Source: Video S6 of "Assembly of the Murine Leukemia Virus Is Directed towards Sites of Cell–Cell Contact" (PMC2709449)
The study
The authors use spinning disc confocal microscopy of living cells to follow single fluorescent MLV particles in virus-producing cells, alone or cocultured with uninfected target cells.

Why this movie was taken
It is one of a series of cocultures. A human HEK293 cell producing MLV is filmed with a rat XC target cell. The producer makes the viral structural protein Gag-YFP (shown red; in part diffuse in the cell, with viral particles seen as small dots) and dynamin2-CFP (green, used as a marker of cell-cell contact). The target expresses Lifeact-CFP (green, binds actin); in most other movies of the series it instead carries a CFP-tagged virus receptor. Left panel: red only; right panel: red and green merged. The clock (apparently h:min:s) starts at zero; the frame interval and scale are not given here. The last frame appears to be an overlay of all frames, as in related movies (its clock reads 88:88:88.888), so it is not a time point.

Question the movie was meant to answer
Where on the producer cell do new viral particles appear, and how do they move afterwards?

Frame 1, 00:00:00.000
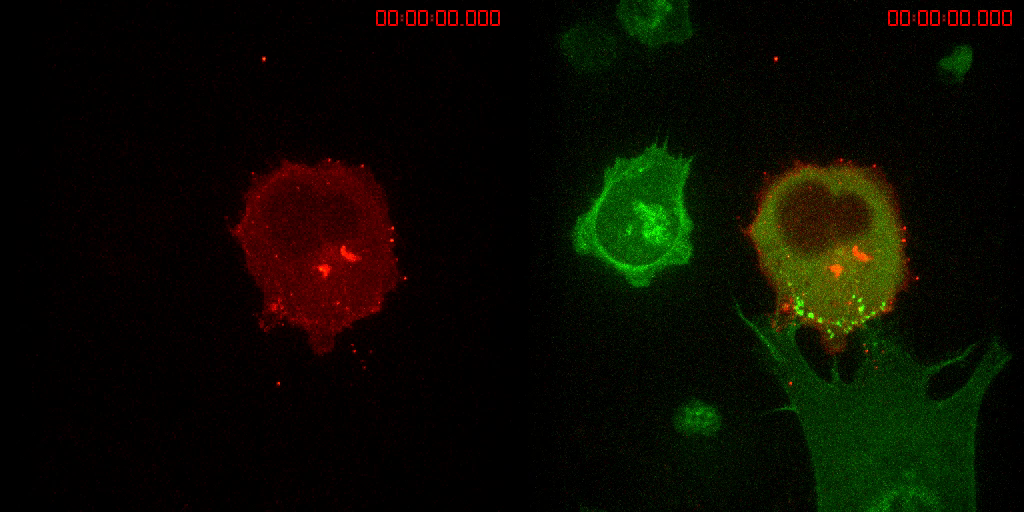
The pair at the centre is a virus factory touching a potential host. In the HEK293 producer, Gag is made in the cytosol. From other work, Gag binds the inner leaflet of the plasma membrane, where a few thousand copies pack into a sphere that buds out, so assembly turns dim diffuse Gag-YFP into a bright dot. Envelope protein on the virus can then bind receptor on a target such as the rat XC cell, whose actin is reported by Lifeact. The movie asks whether new dots arise all over the producer surface or mainly at the contact, and whether they stay there or move onto the target.

Contact is already established: the XC cell reaches the producer with thin, actin-containing extensions, and dynamin2-CFP puncta line the producer edge facing it, while the free edge has almost none. This suggests a polarized membrane, perhaps with local endocytosis or adhesion. Gag is still largely diffuse, so there is probably a pool available for assembly. Two large Gag clusters beside the nucleus are probably endosomal or aggregated material. Small dots sit around the free edge, near the contact and over the target, so some particles formed earlier; a single frame cannot show where. The neighbouring Lifeact cell does not touch the producer.

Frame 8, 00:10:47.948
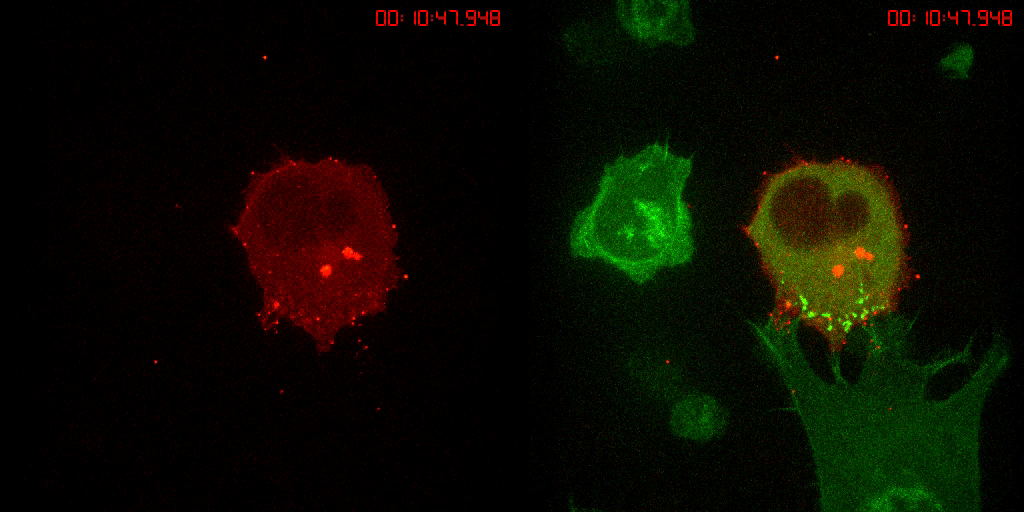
The producer keeps its contact with the XC cell and begins to pass virus across it. Between about 5 and 9 min two or three Gag-YFP dots come off the contact edge and move a short way over the target beside a Lifeact cable that runs up to the producer, joining older dots on that margin. Receptor-bound virus drawn along target actin would do this, although a thin producer protrusion could too. The contact edge behind them also gains dots, with no comparable gain along the free edge. Assembly there is likely, but particles shifting along the membrane could contribute. Diffuse Gag remains, so the assembly pool is not exhausted.

Dynamin2-CFP puncta rearrange but stay confined to the contact, so the polarity is stable while its components turn over or move.

The XC cell is still remodelling its edge: between about 3 and 6 min it withdraws a long, thin extension into a broader margin beside the producer. Over the target, one particle first clear at about 1.6 min travels away from the producer until about 6 min and then slows, while another only creeps along the outer margin; their origin was not seen. A lone particle that appears off both cells around 9 min lies against a faint, out-of-focus rounded body and shifts between frames, so it is loosely held or drifting.

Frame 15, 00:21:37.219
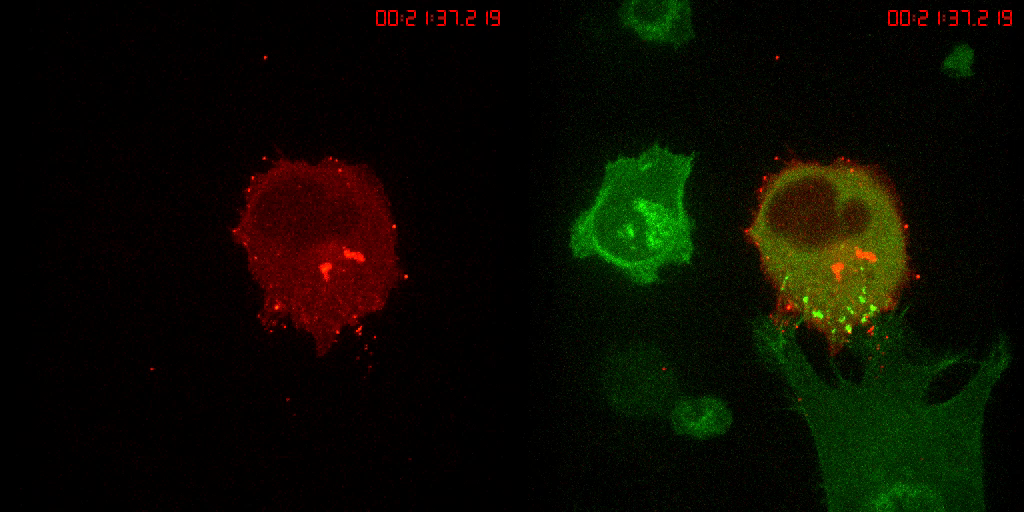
The producer now hands over its first large batch of virus. At one stretch of the contact, several edge dots draw together into a bright Gag patch that keeps growing until about 20 min; by 21.6 min the patch has come away from the producer onto the XC margin. Its dots are partly gathered from nearby membrane, perhaps joined by fresh assembly. Closer to the pointed lobe, a single dot rises from barely above diffuse Gag to full brightness between about 17 and 22 min while staying in place. An HIV-1 shell takes about 8 to 9 min to assemble (PMC2766258), so this is probably assembly on the spot, although arrival from nearby cannot be excluded with a frame every 1.5 min. A few dots also gather along one free flank, so any contact bias is relative rather than absolute. Gag-YFP is still largely diffuse, leaving material for assembly.

Dynamin2-CFP shifts from a fine row into fewer, larger puncta, some lying deeper in the producer, probably as contact structures merge or are internalized. The XC cell spreads one spiky arm into a rounded, ruffled margin, so it remains active at the contact.

One dim particle over the target moves progressively away from the producer, toward the XC cell body. Surface transport by actin flow or transport after uptake could both do this; its origin is still unseen. A second particle only creeps.

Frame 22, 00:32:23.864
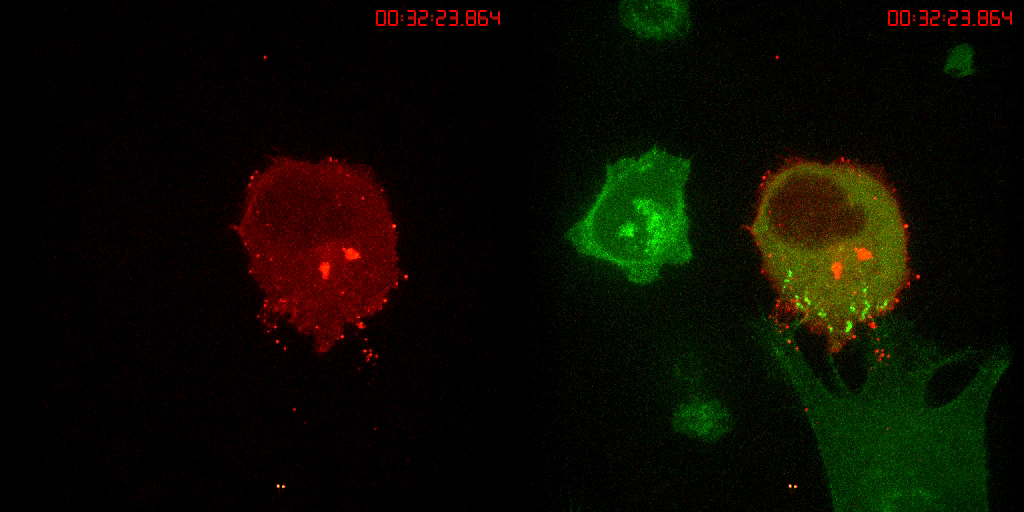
The producer's first batch of virus is now travelling over the XC cell while a second collects behind it. The cluster that left the edge resolves into distinct dots by about 28 min and draws tighter by 32 min, moving steadily away from the producer throughout. On the other side of the contact, dots leave the producer's lobe along the target arm at nearly the same pace. Such matched, slow motion suggests transport by the target, probably retrograde actin flow coupled to receptor-bound virus, though some dots could still sit on thin producer protrusions.

Where the first batch departed, new Gag dots build another bright patch from about 27 min. The dot that brightened beside the lobe holds its place and brightness for some ten minutes and only starts to edge outward at 32 min, as a finished particle still attached to the producer might. Two dots on the free flanks also start to brighten in place, so assembly is probably not confined to the contact, but these stay put and the contact gains more.

Dynamin2-CFP puncta become smaller and partly align in short rows running into the producer. This weakens the earlier idea of steady merging and suggests continuing membrane or adhesion remodelling.

The dim particle far over the XC cell has stopped, while the one along its outer margin keeps creeping. Diffuse Gag remains plentiful.

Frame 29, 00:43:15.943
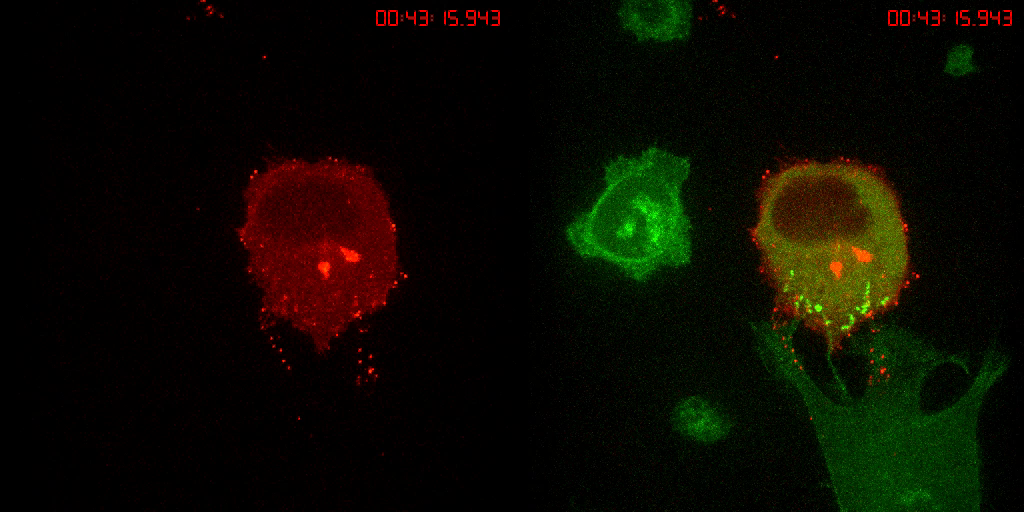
The producer sends a second batch of virus across, and particles already over the XC cell keep moving away from it. Between about 34 and 38 min the new patch stretches out from the contact edge as a short file and separates into dots that follow the first cluster, so by 43 min a column reaches farther over the target. The dot that brightened in place beside the lobe leaves as well: by about 35 min it is out over the target and it then travels behind the cluster. This is one particle followed from its first appearance, through a wait of some ten minutes at the contact, to transfer. The file on the opposite target arm also lengthens away from the producer.

The arms keep reaching the producer, but the web margin between them recedes about half as far as the leading dots advance. Web retreat may therefore carry part of the motion; the rest suggests directed transport, probably by retrograde actin flow coupled to receptor-bound virus. Lifeact does not resolve that flow here, and thin producer protrusions could still carry some dots.

Fresh dots at the contact edge suggest replenishment. The free edge keeps its particles without forming outward files. Dynamin2 puncta keep rearranging into rows confined to the contact side, so polarity persists.

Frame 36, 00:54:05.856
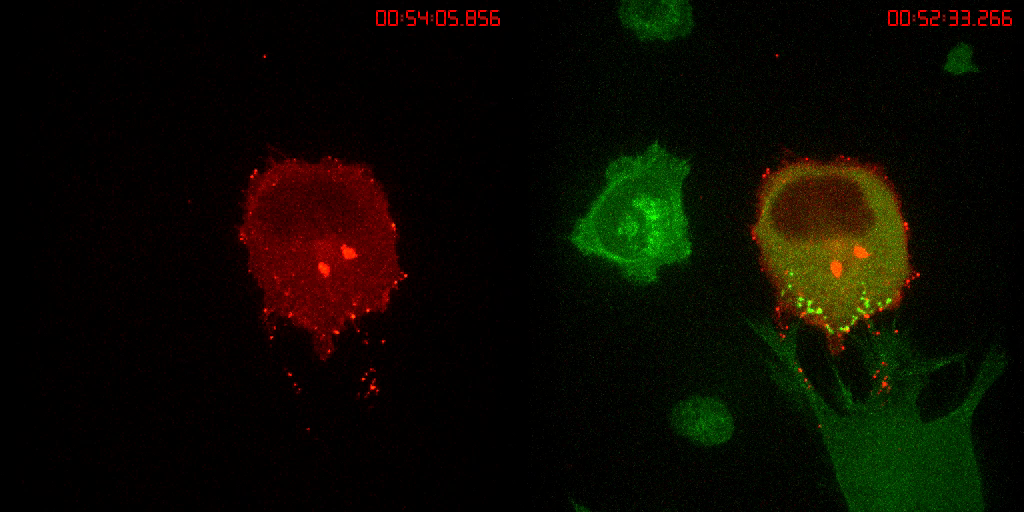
The producer keeps virus at its contact edge while particles already over the XC cell travel on toward its body. On one target arm the continuous file breaks up: its leading dots move farther along the arm as a small group, leaving a gap behind them, and two or three stay near the producer. Particles that outrun the producer edge this way are unlikely to sit on short protrusions, so this favours surface transport by the target. On the other margin the column also keeps advancing, roughly two-thirds as far, and tightens a little, while separate dots come off the producer into the space behind it. One of these, followed from about 49 min, moves some three times faster than the column, so late arrivals close on the leaders. The dim lone particle on the outer margin also keeps advancing.

The XC margins thin into spikier, actin-rich extensions without collapsing. The web between them retreats, but less far than the dots advance, so bulk retraction alone does not readily explain the movement; retrograde flow remains the likelier cause of the rest.

Bright Gag dots now line the producer's contact edge, though none is seen forming. Dynamin2 puncta shift from inward rows toward a V following that edge, still absent from the free side.

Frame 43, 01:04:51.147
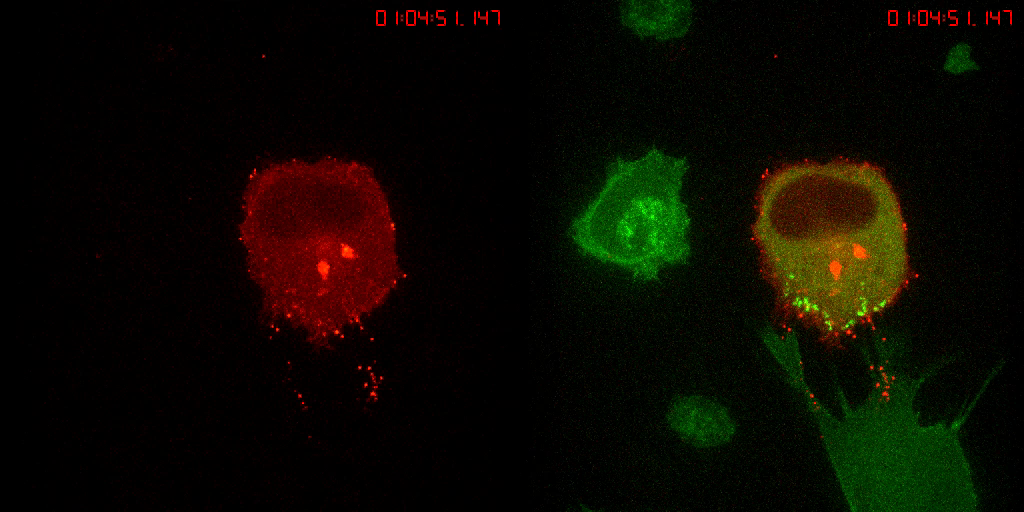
The producer still seems to be supplying virus to the XC cell while earlier particles travel on. Dots form a loose string from its contact edge to the column on one target margin, clearest at about 61 to 63 min. The column then gains distinct dots at its producer-facing end, while its tip advances only slightly, so it probably grows from behind. On the other arm the leading group keeps moving toward the XC cell body, the lone particle creeps ahead of it, and two or three dots linger near the producer.

The XC cell is also pulling back. An arm without virus shrinks to a thin fibre, and the tip of one virus-bearing arm withdraws. Most of that arm's particle advance comes before the tip withdraws, so retrograde flow still fits, with retraction as a probable contributor.

The producer draws in its pointed lobe yet keeps Gag dots and the dynamin2 V at the contact; the free edge still forms no outward files.

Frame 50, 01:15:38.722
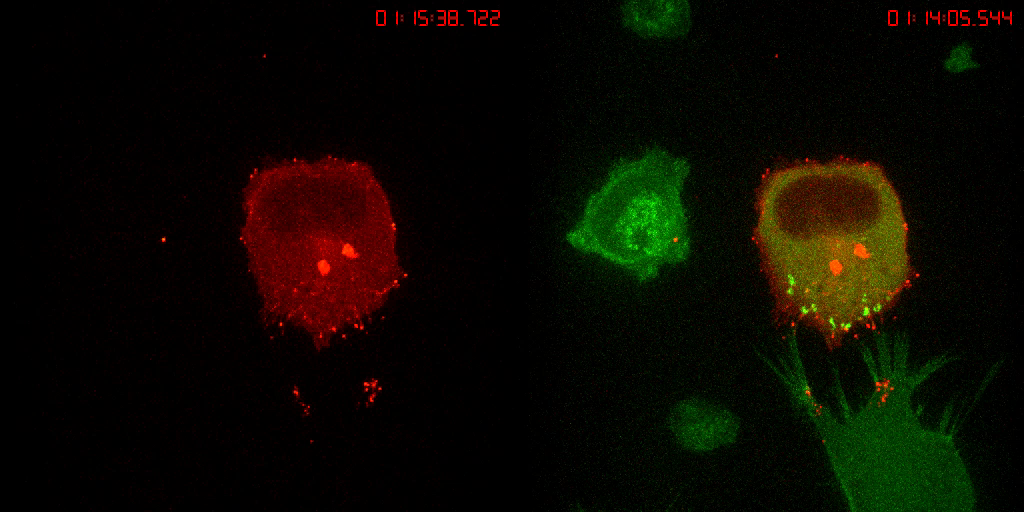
The XC cell is gathering captured virus where its extensions meet the cell body, while the supply from the producer dwindles. On one arm, trailing dots advance several times farther than the leaders, so the spread file closes into a short group. The other column still takes in two or three followers between about 66 and 73 min, each moving about three times as fast as the column did earlier, while its tip stands nearly still; it fills from behind and compacts at once. The leaders probably slow where actin flow weakens or where they become trapped; uptake is possible but unresolved.

The XC arms lose their webbing and become fans of thin, actin-rich spikes, still reaching toward the producer. Particles move inward while the spike tips largely hold, favouring retrograde flow, although the withdrawing web could drag some along.

The producer keeps Gag dots along its contact edge, but the bridge to the target empties. The dynamin2 V breaks into separate clusters, still on that side.

At about 69 min a particle jitters beside the untouched Lifeact neighbour, and by 71 min a lone one sits on it, probably captured from the medium: far fewer than at the contact.

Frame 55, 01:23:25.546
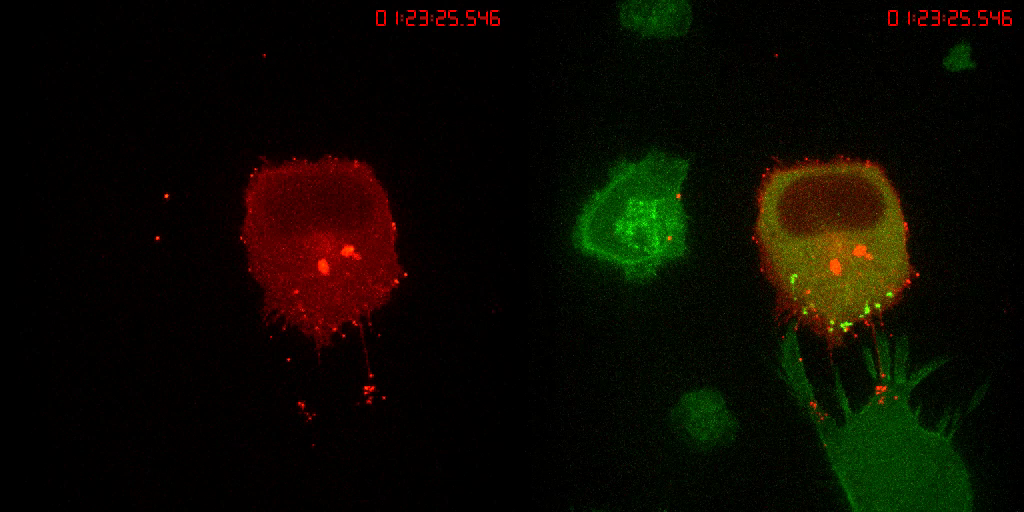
The producer resumes delivery, and a thin Gag-YFP thread now joins it to the XC cell. From about 17 min past the hour, a bright dot leaves the contact edge and moves steadily along one target spike, drawing the thread out behind it, then slows on nearing the captured cluster. Virus bound to receptor while still attached to producer membrane, pulled by actin flow in the spike, would do this; a producer filopodium pushing outward could too. This corrects my discounting of producer protrusions: at least one reaches the cluster. A fainter thread also extends from the lobe's tip.

On the other arm, a dot moves off the contact edge toward the older group without a visible thread, so it may already be free. That arm changes from a fan of spikes back to a broad blade, while both captured groups shift little.

Dynamin2 clusters stay at the contact. A second particle appears on the untouched neighbour, consistent with slow capture from the medium.

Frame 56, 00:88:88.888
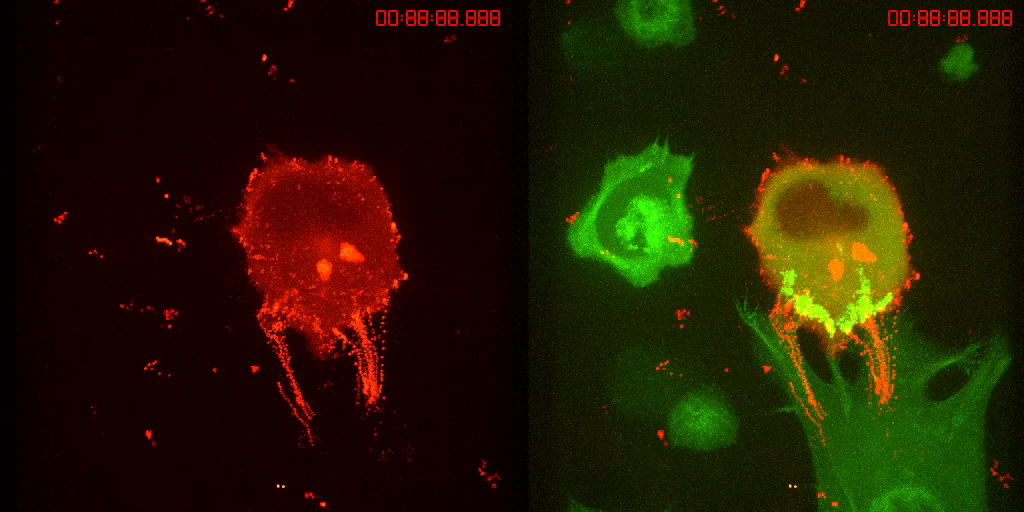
Summed over the whole film, the producer's virus leaves mainly by one route: across its contact with the XC cell and inward over the target. This frame overlays all time points, so direction and order come from the earlier notes. Two bundles of near-parallel Gag-YFP tracks run from the contact edge along two target arms and end near the XC cell body, skipping the cell-free gaps between arms. Many particles thus share each path, as expected for receptor-bound virus coupled to retrograde actin flow, although producer threads may have carried some.

The free edge leaves only short smears, so its particles stay local. Particles off the producer leave short, scattered traces, and those on the Lifeact neighbour barely travel. The lone particle's track begins partway along its arm, so its origin remains unknown.

Dynamin2-CFP merges into a V just behind the tracks: its shifting clusters remained confined to the contact. The pattern supports contact-biased supply, probably through local assembly, but an overlay cannot show dots forming.

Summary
The HEK293 producer makes Gag in its cytosol. From other work, Gag packs beneath the plasma membrane and buds as virus, whose envelope can bind receptor on a target. Contact with the XC cell already exists at 0 min, and dynamin2 puncta mark that side throughout, although they keep rearranging. From about 5 min single dots leave the contact edge onto the target. A bright Gag patch gathers at the edge and crosses at about 21 min; a second follows at 34 to 38 min. Dots on two XC arms form files that move away from the producer at a steady, similar pace until about an hour, then slow. Later dots cross about three times faster and catch up, so by 76 min both groups have compacted near the XC cell body while the arms become spiky fans. Around 77 to 83 min another dot crosses, drawing a Gag-YFP thread. Retrograde actin flow in the target probably drives the transport, with retreat of the web between arms contributing. Diffuse Gag rises by roughly a quarter while diffuse dynamin2 stays level, so supply is not exhausted.

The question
The movie answers much of this. Particles appear around the whole producer, but most that leave do so at its XC contact (22, 32, 43 and 54 min). One contact dot was followed from faint to full brightness in place (about 17 to 22 min), through some ten minutes' wait, and then onto the target (32 to 43 min). This is probably assembly followed by transfer, although arrival from nearby membrane is not excluded. The large patches also gathered older dots, and a few free-flank dots brightened in place too, so the bias is relative. The later movement is clear: contact particles advance along target arms toward the XC cell body, then slow and cluster (22, 54 and 76 min), whereas free-edge particles stay within a few particle widths, some for the whole film. The final overlay confirms two track bundles from the contact, without giving their order. Whether every particle was fully released, and whether any entered the target, remains open.

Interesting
1. Leading particles slow at about an hour, when the web between the XC arms also nearly stops retreating, whereas later particles on bare spikes run about three times faster. In other cells, virus moves along actin protrusions at the rate of retrograde flow (PMC2518865). The slow leaders may be carried partly by web retreat and the fast followers by flow in the spikes. I am confident of the speeds, not the cause. Actin speckle tracking, myosin or actin inhibitors, and a pH-sensitive envelope label would separate flow, retraction and uptake.

2. A Gag-YFP thread trails a late crossing dot. It could be a producer membrane tether pulled by the target, or a pushing filopodium. The thread is clear, but its origin uncertain. A producer membrane label, actin labelled differently in each cell, and correlative electron microscopy would test this; severing the thread by laser would show whether it is under tension.

3. The two Gag clusters beside the nucleus keep changing outline but stay in place, with no visible traffic to the contact. One is elongated at first, more compact at 54 min and irregular again at 83 min. They may be endosomal stores or aggregates; that identity is a guess. Endosome markers and photoconvertible Gag would show what they are and whether they feed assembly.

